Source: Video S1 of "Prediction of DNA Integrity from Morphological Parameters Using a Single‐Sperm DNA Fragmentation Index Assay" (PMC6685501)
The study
The authors prepare human sperm on glass cover slides with hyaluronic acid (HA) chemically attached to the surface. They then image single cells in brightfield and, after acridine orange staining, in fluorescence, to ask whether a sperm's shape is related to the integrity of its DNA. Donor semen was bought frozen, thawed and washed, and a small drop was placed on the slide.

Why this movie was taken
It belongs to the description of the preparation step, before air-drying, fixing or staining, when live sperm are in liquid on the coated glass. HA is a ligand of the cell receptor CD44 and is already used on dishes in fertility clinics. The movie is a single panel of unlabelled transmitted-light images, with no fluorescent marker, clock or scale bar. Frame interval, magnification and donor are not stated. The file has no descriptive caption, so it is unsure how it differs from the companion video, and an uncoated control cannot be ruled out.

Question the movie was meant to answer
How do the heads and tails of live sperm behave over time on the HA-coated surface?

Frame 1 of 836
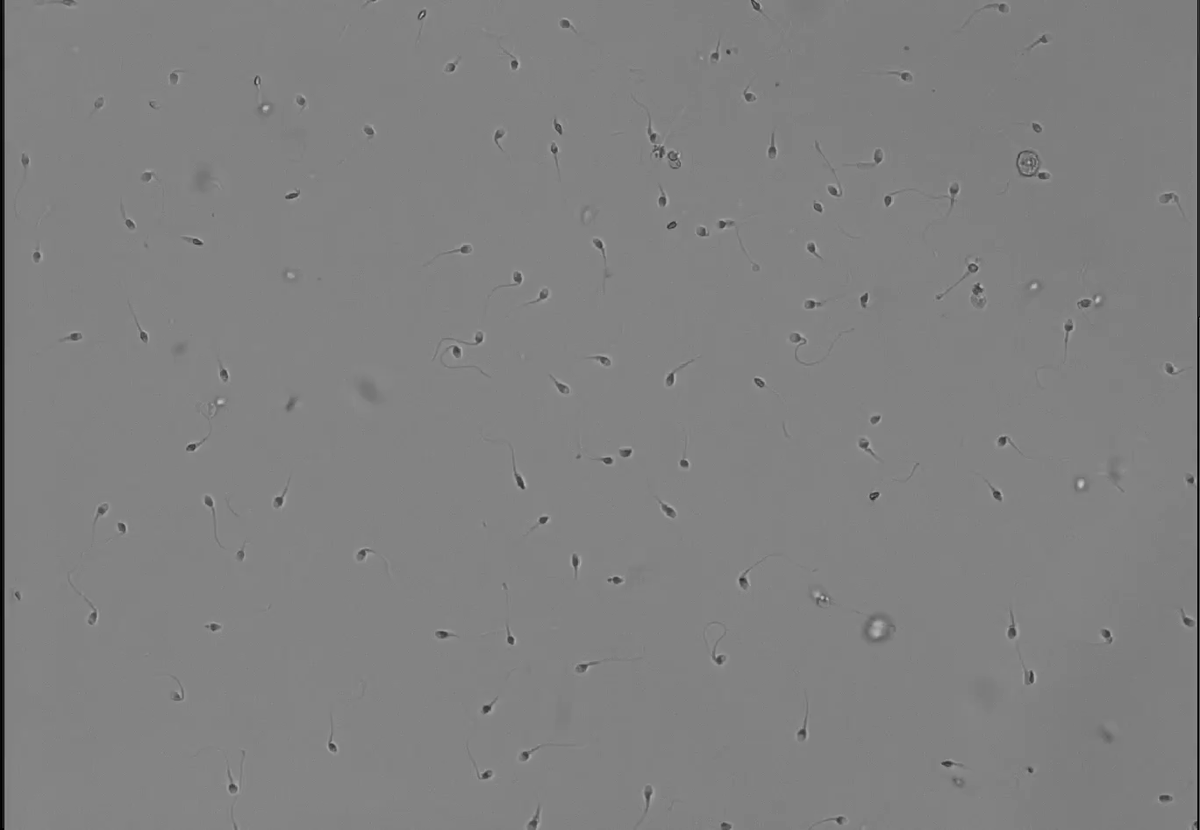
Human sperm from a thawed, washed ejaculate have settled onto glass that is probably HA-coated, and the movie asks whether the surface holds their heads while their tails keep working. Each cell carries tightly packed DNA in an oval head and mitochondria in the midpiece, and swims with a flagellum whose dynein motors bend the axoneme using ATP. In other work, mature sperm bind HA through head-surface receptors, with CD44 and the hyaluronidase PH-20 among the candidates. A bound motile sperm beats its tail without travelling (PMC2868308), whereas a free one swims away and a dead one lies still or drifts.

About a hundred heads lie scattered, mostly in one focal plane, so most cells are at or near the glass. They point in all directions, with no sign of alignment by flow. Many tails show only their first part, because the rest beats too fast to resolve, rises out of focus or is smoothed away by the recording; others are sharp along long curves. The sample is mixed: some necks are sharply bent, some tails are looped, some heads show no tail, and a large round cell, probably a leukocyte or immature germ cell, sits beside one sperm. One still cannot separate binding from settling, or living from dead; that needs motion.

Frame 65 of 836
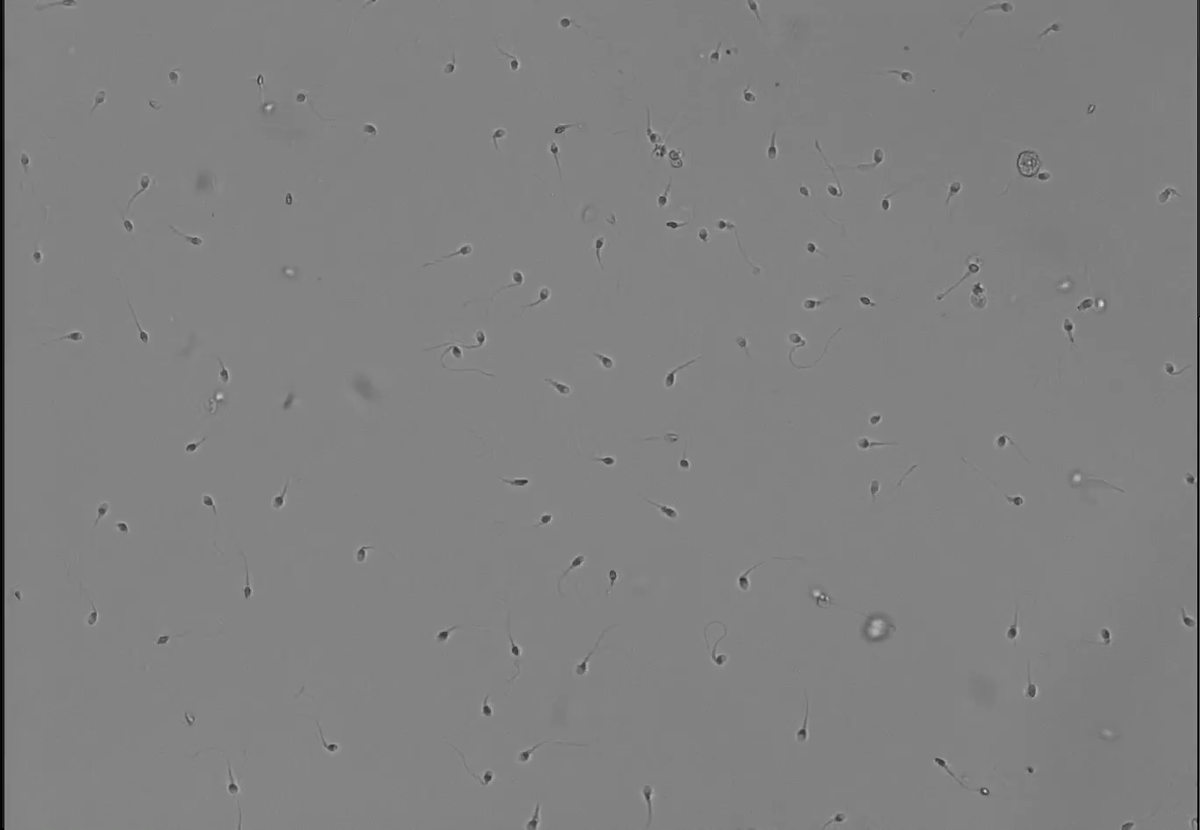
Most sperm are staying put while their flagella keep working, as expected if the heads are held at the glass. Across the field, the majority of heads keep their positions, yet many of their tails change course: one sperm below the round cell swings its tail from a downward slant to nearly horizontal around an unmoved head. Another, near the two stuck clumps, pivots on the spot, showing its flattened head at different angles, which suggests a loose, probably single-point tether.

A minority are not held. One sperm that starts beside the round cell travels several head lengths away from it, and others wander and flip between face-on and edge-on as they roll, so their motors work but they lack firm attachment. A few cells keep the same shape throughout and are probably immotile; another, with its tail in a closed loop, is equally still but could be paused rather than dead.

Anchored heads with moving tails fit HA binding, but nonspecific sticking to glass would look the same without an uncoated control.

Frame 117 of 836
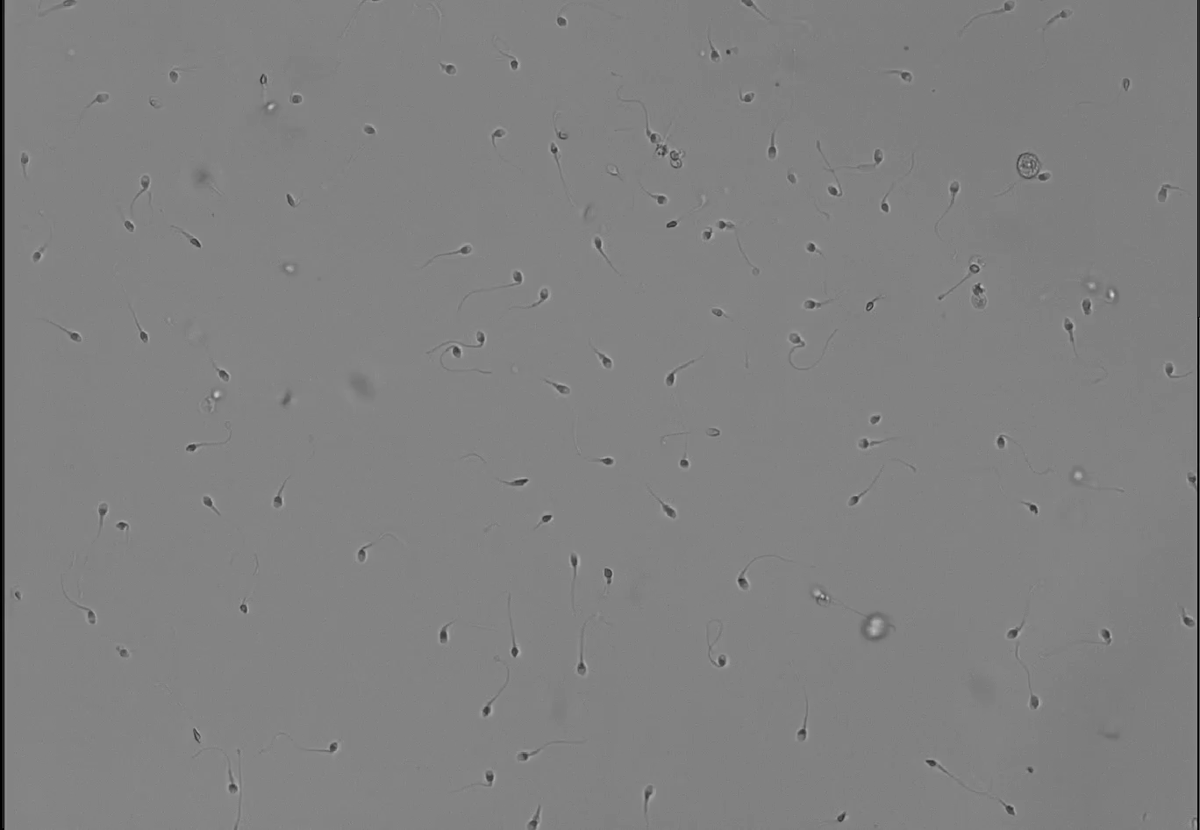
The attachment is lasting under load: most heads have kept their places through another stretch of beating, while many flagella have changed direction. A sperm near the lower left edge of the group swings its tail from upward to sideways around an unmoved head, and others turn likewise, so dynein-driven bending probably goes into torque and stirring fluid rather than travel.

The pivoting cell beside the stuck clumps keeps turning on its spot, passing repeatedly between broad and narrow head profiles. This strengthens the case for a small flexible contact, since a broadly bonded head could not roll so freely.

A few cells still creep. One at the lower left and another above the round cell each progress about three head lengths, far slower than typical free swimming if the frame rate is ordinary, so they may be weak swimmers or briefly sticking. More tails can now be traced, but sharper imaging could explain this, so it is not evidence of slowing.

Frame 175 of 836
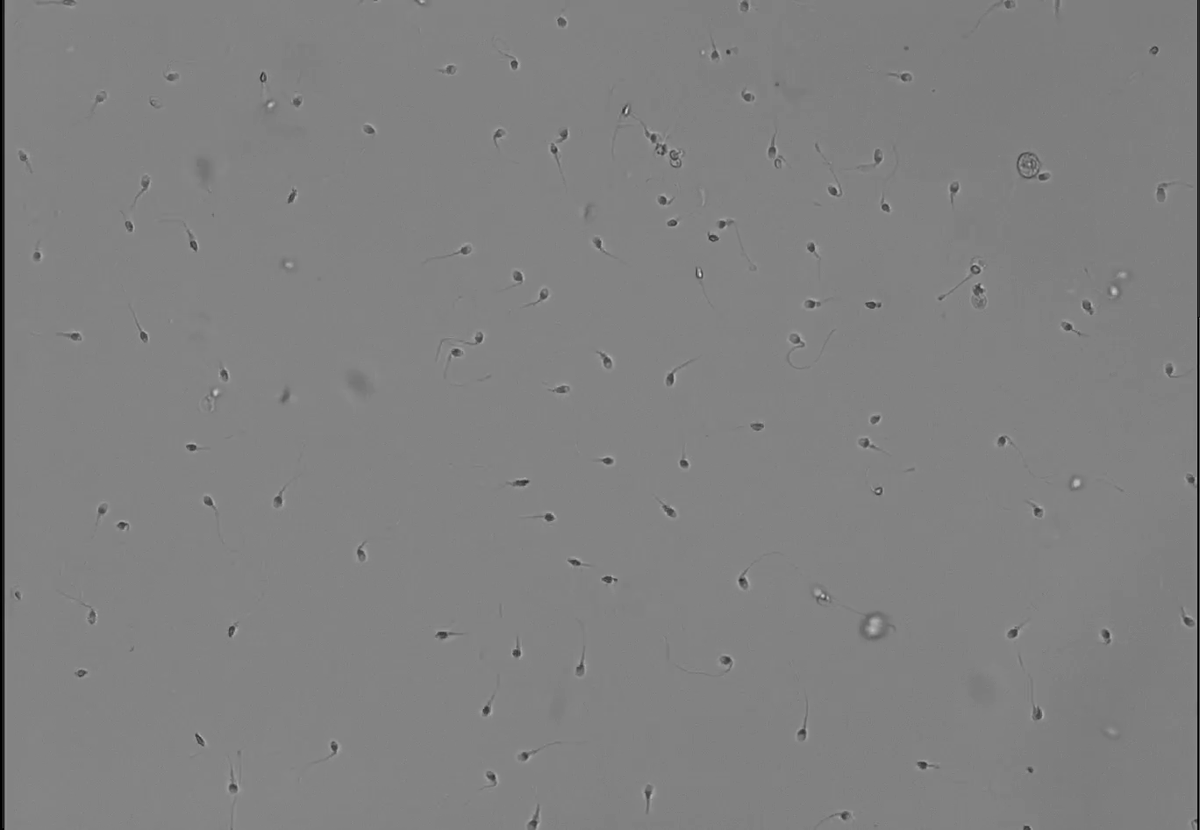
Attachment continues to hold against beating, but at least one sperm appears to be held by its tail instead. Below the sperm with the fixed U-shaped tail, the end of one flagellum stays put while its own head shifts and turns into a bright or ring-like profile, probably tilting away from the glass. Such a contact is hard to explain by head receptors, so some nonspecific sticking probably coexists with any HA binding.

Most heads still keep their places. Two neighbours low in the central group have swung their tails from vertical to sideways, and a sperm whose tail was looped has thrown it into a long open curve. That change of shape around a nearly unmoved head suggests a working axoneme, whereas the U-tailed cell remains unchanged.

The unheld minority creeps steadily rather than darting: several, including one left of the tail-held cell, advance roughly three head lengths, some changing profile as they roll. This favours weak propulsion or drag near the surface over firm capture.

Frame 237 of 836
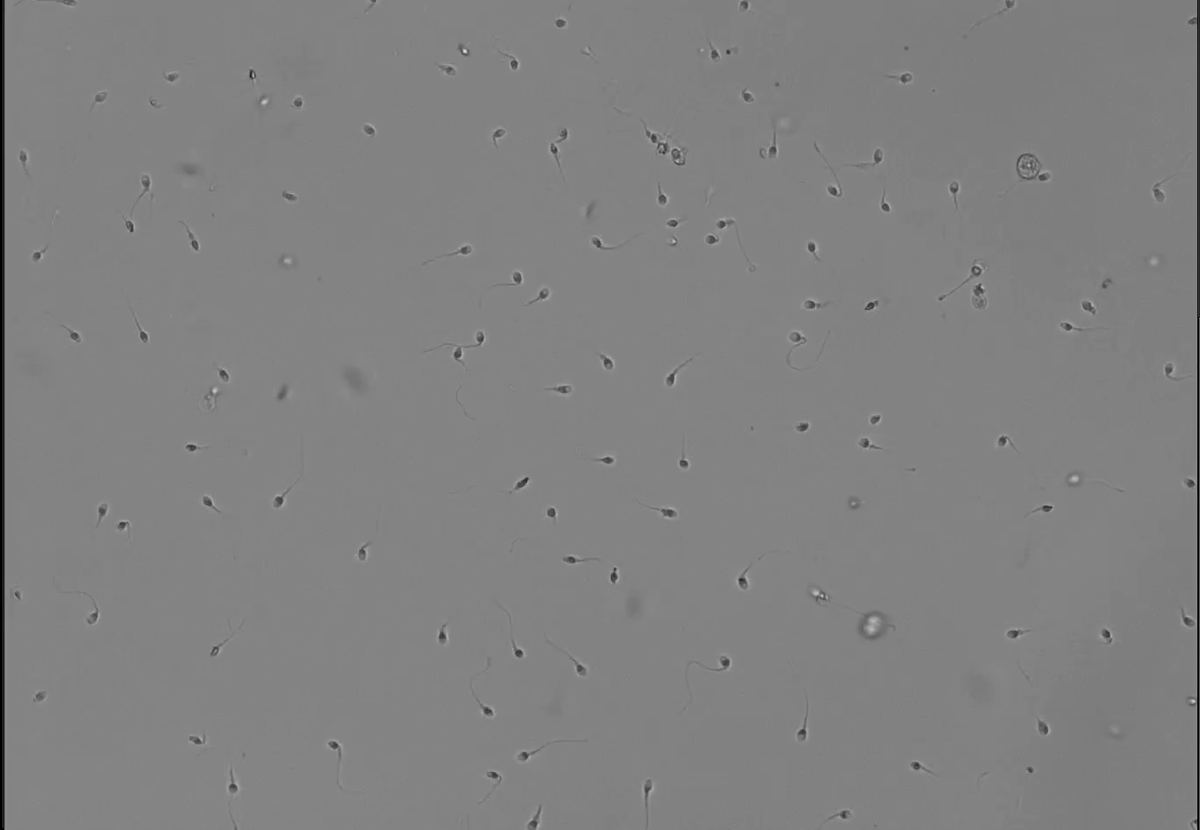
The tail-held sperm now gives stronger evidence for contact away from the head: its flagellar end stays fixed while the head swings around it, turns bright, then blurs as it leaves the focal plane. Its head is evidently free, so head receptors cannot explain this hold; nonspecific adhesion of the tail tip is more likely.

Most other heads remain in place. Several low in the group swing their tails or swivel, and one at mid-height, right of the U-tailed cell, turns repeatedly on its spot, consistent with a small, flexible attachment and continuing axonemal bending.

The unheld sperm left of the tail-held one advances about four head lengths at a nearly constant rate, alternating broad and narrow profiles. Another at the lower left moves the opposite way. Defocused bodies elsewhere do share a slow drift, but of only about a third of a head length, so flow cannot carry either sperm. Steady travel makes slow, rolling propulsion more plausible for these cells than intermittent sticking. The U-tailed cell's flagellum tightens its curve very slightly.

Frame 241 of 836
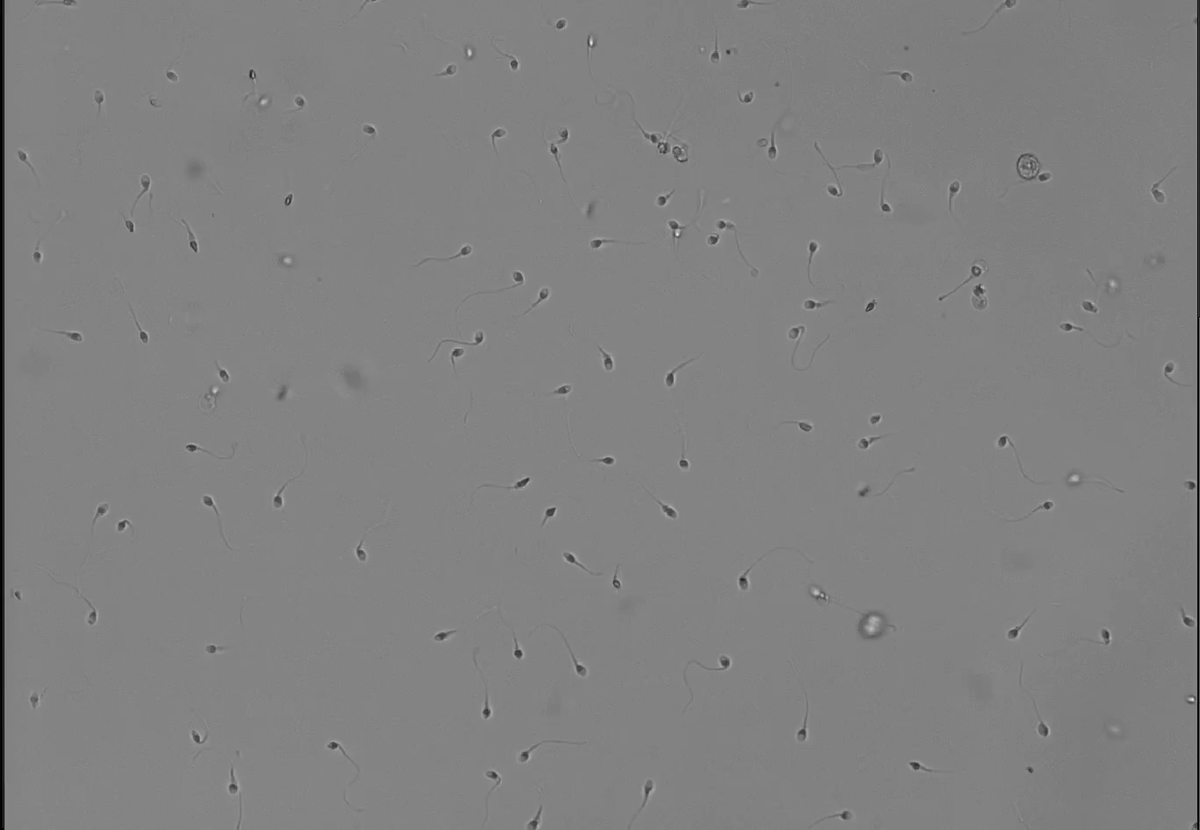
Most heads are still held while active flagella turn the cells around them, and turns this large between two successive distinct images favour motor-driven bending over passive drift. Just above the low central group, one sperm swings its tail from upward to sideways with barely any head displacement. Below the U-tailed cell, one of two neighbours swaps a downward-slanting tail for an upward one. The U-tailed sperm also moves for the first time clearly: its head tips about the bent neck and its flagellum narrows from a wide U to a deep, narrow one, so this axoneme is probably working too.

The tail-held sperm can now be traced along its whole S-curved flagellum, from the unmoved end to its head, which has swung back nearer the focal plane. This strengthens the case for attachment at the tail tip.

Tails look longer across the field at once, which probably reflects restored image detail rather than a shared slowing of the beat.

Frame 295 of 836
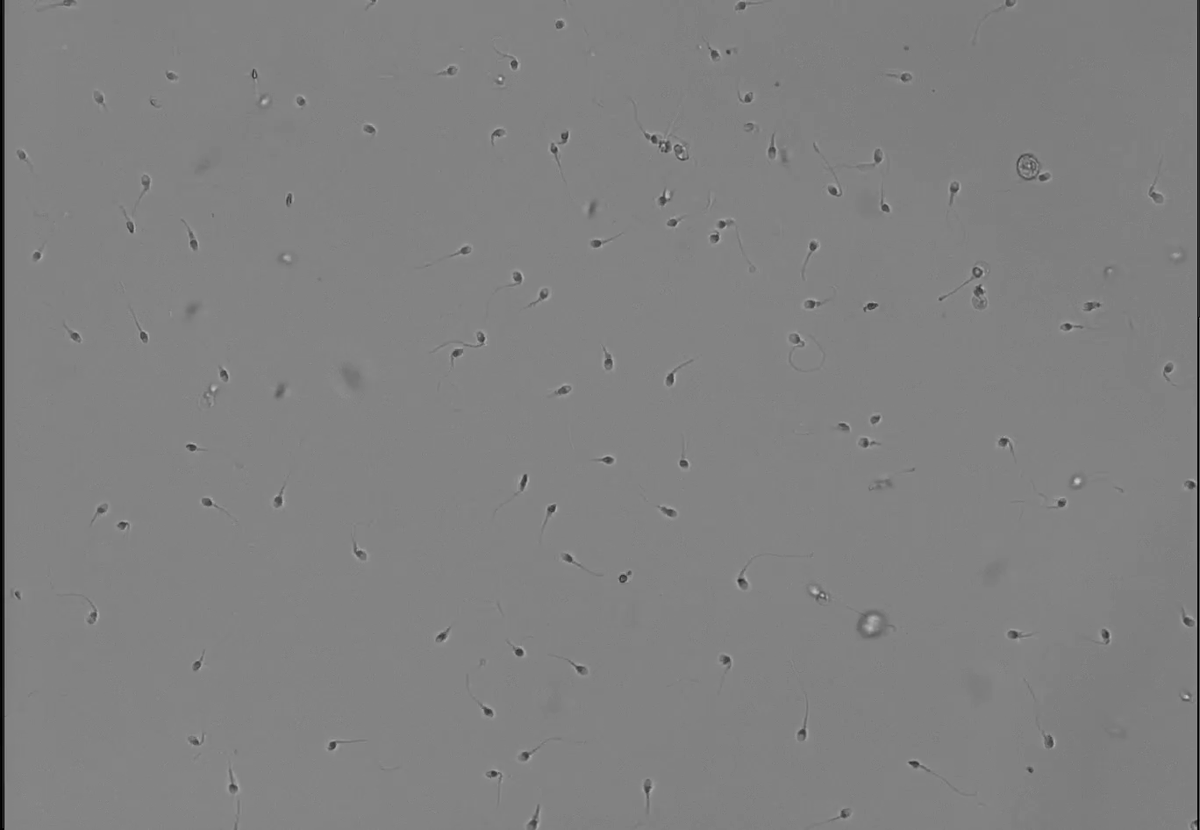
The flagellum of the U-tailed sperm bends around a head that stays put, so its axoneme is probably working. Its curve opens, narrows into a deep U, then closes almost to a ring.

Most neighbours also remain held. One sperm in the central group swivels from nearly horizontal to steeply tilted with little net travel, again suggesting a flexible contact. The tail-held cell's head repeatedly brightens, darkens and blurs, so it swings through different heights above the glass while its far tail end stays anchored.

The unheld sperm left of it creeps another three to four head lengths at a near-constant rate, reaching two held neighbours without stopping. It crosses the same surface that holds them, so retention differs between cells. That could reflect HA receptors, but cell-to-cell differences in nonspecific stickiness would do the same.

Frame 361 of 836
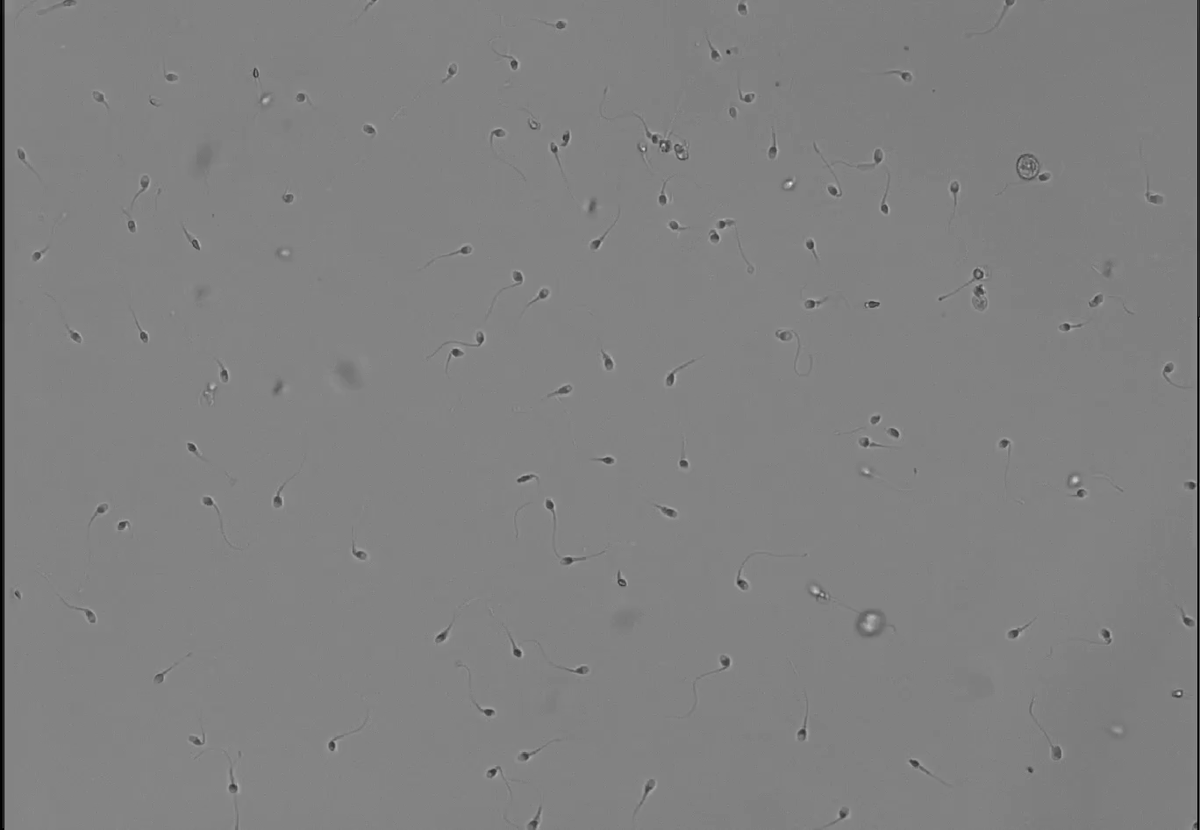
Retention differs sharply between neighbouring cells. The slow unheld sperm passes straight between two held ones and emerges on the far side, advancing four to five head lengths at a near-constant rate. Neither held head is dragged along, so their attachments withstand a close pass, while the traveller is not captured by the surface around them. The creeping cell at the lower left covers between three and four head lengths in the opposite direction, again arguing against bulk flow.

The U-tailed sperm keeps its tail in a nearly closed loop for most of the interval, then unfurls it quickly into an open hook as its head flips over and shifts about one head length. A bend released late and fast suggests a working axoneme, and the head shift points to a slack tether or to contact farther back.

The tail-held cell's head still swings in and out of focus around its unmoved tail tip, and the cell right of the U-tailed one keeps turning on its spot. Beating thus persists without detaching most cells, though the frames cannot identify HA as the glue.

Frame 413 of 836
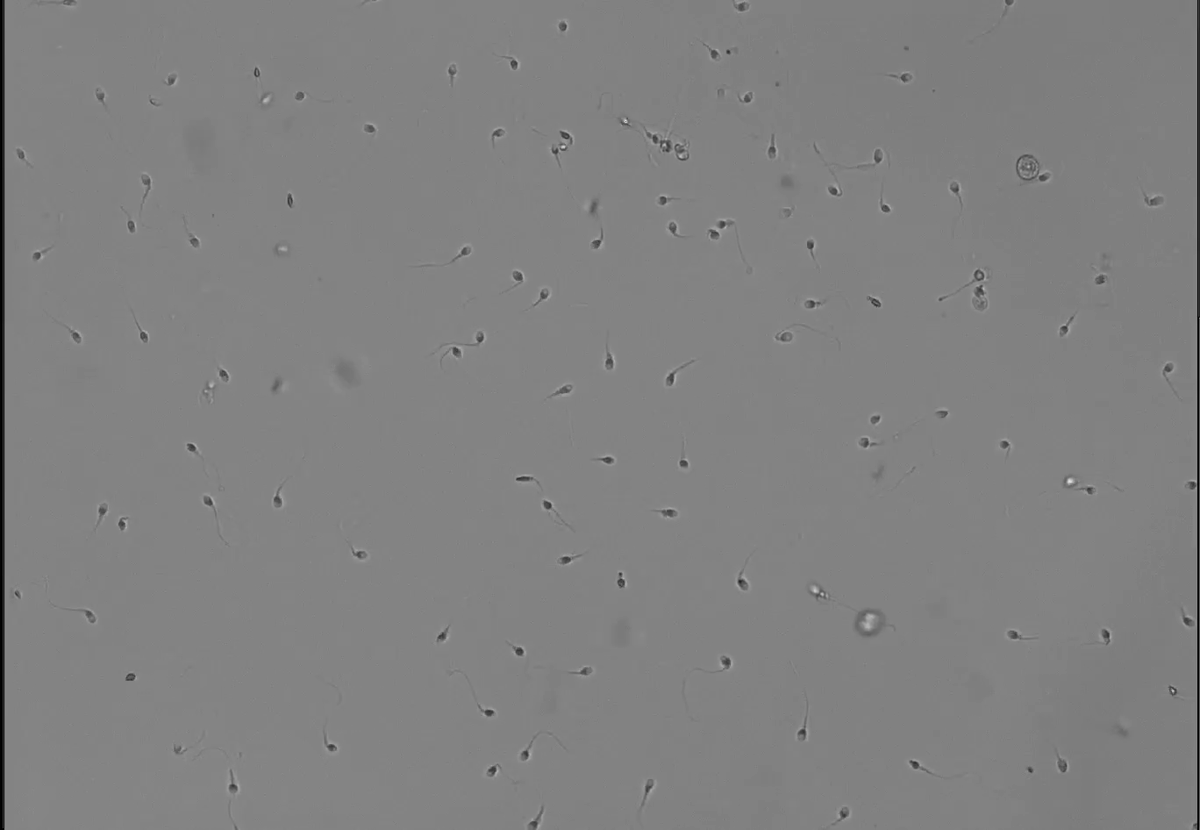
The held and travelling sperm mostly keep to their separate behaviours, but one attachment slips. Right of the upper right stuck clump, a sperm that has been nearly stationary shifts a little over two head lengths and then stays at its new place, as if its contact gave way briefly and re-formed; the cause is not visible.

The sperm that passed between two held neighbours does not stop beyond them. It gains about four head lengths on a gently curved path, with small slow and fast steps that fit head yaw as it rolls. Its tail trails behind the leading head, which supports flagellar propulsion. The creeping cell at the lower left still heads the opposite way at an unchanged pace, covering nearly three head lengths.

The U-tailed sperm's flagellum passes from a hook through an arch to a long, open curve, without closing into a ring, while its head moves little. Its axoneme thus works against a contact that restrains the head for now, though perhaps slackly.

The tail-held cell's head changes from bright to a dark blur, probably crossing the focal plane around its anchored end. The cell right of the U-tailed one keeps turning on its spot. These contacts restrain travel without stopping the beat, but HA's role remains unproven.

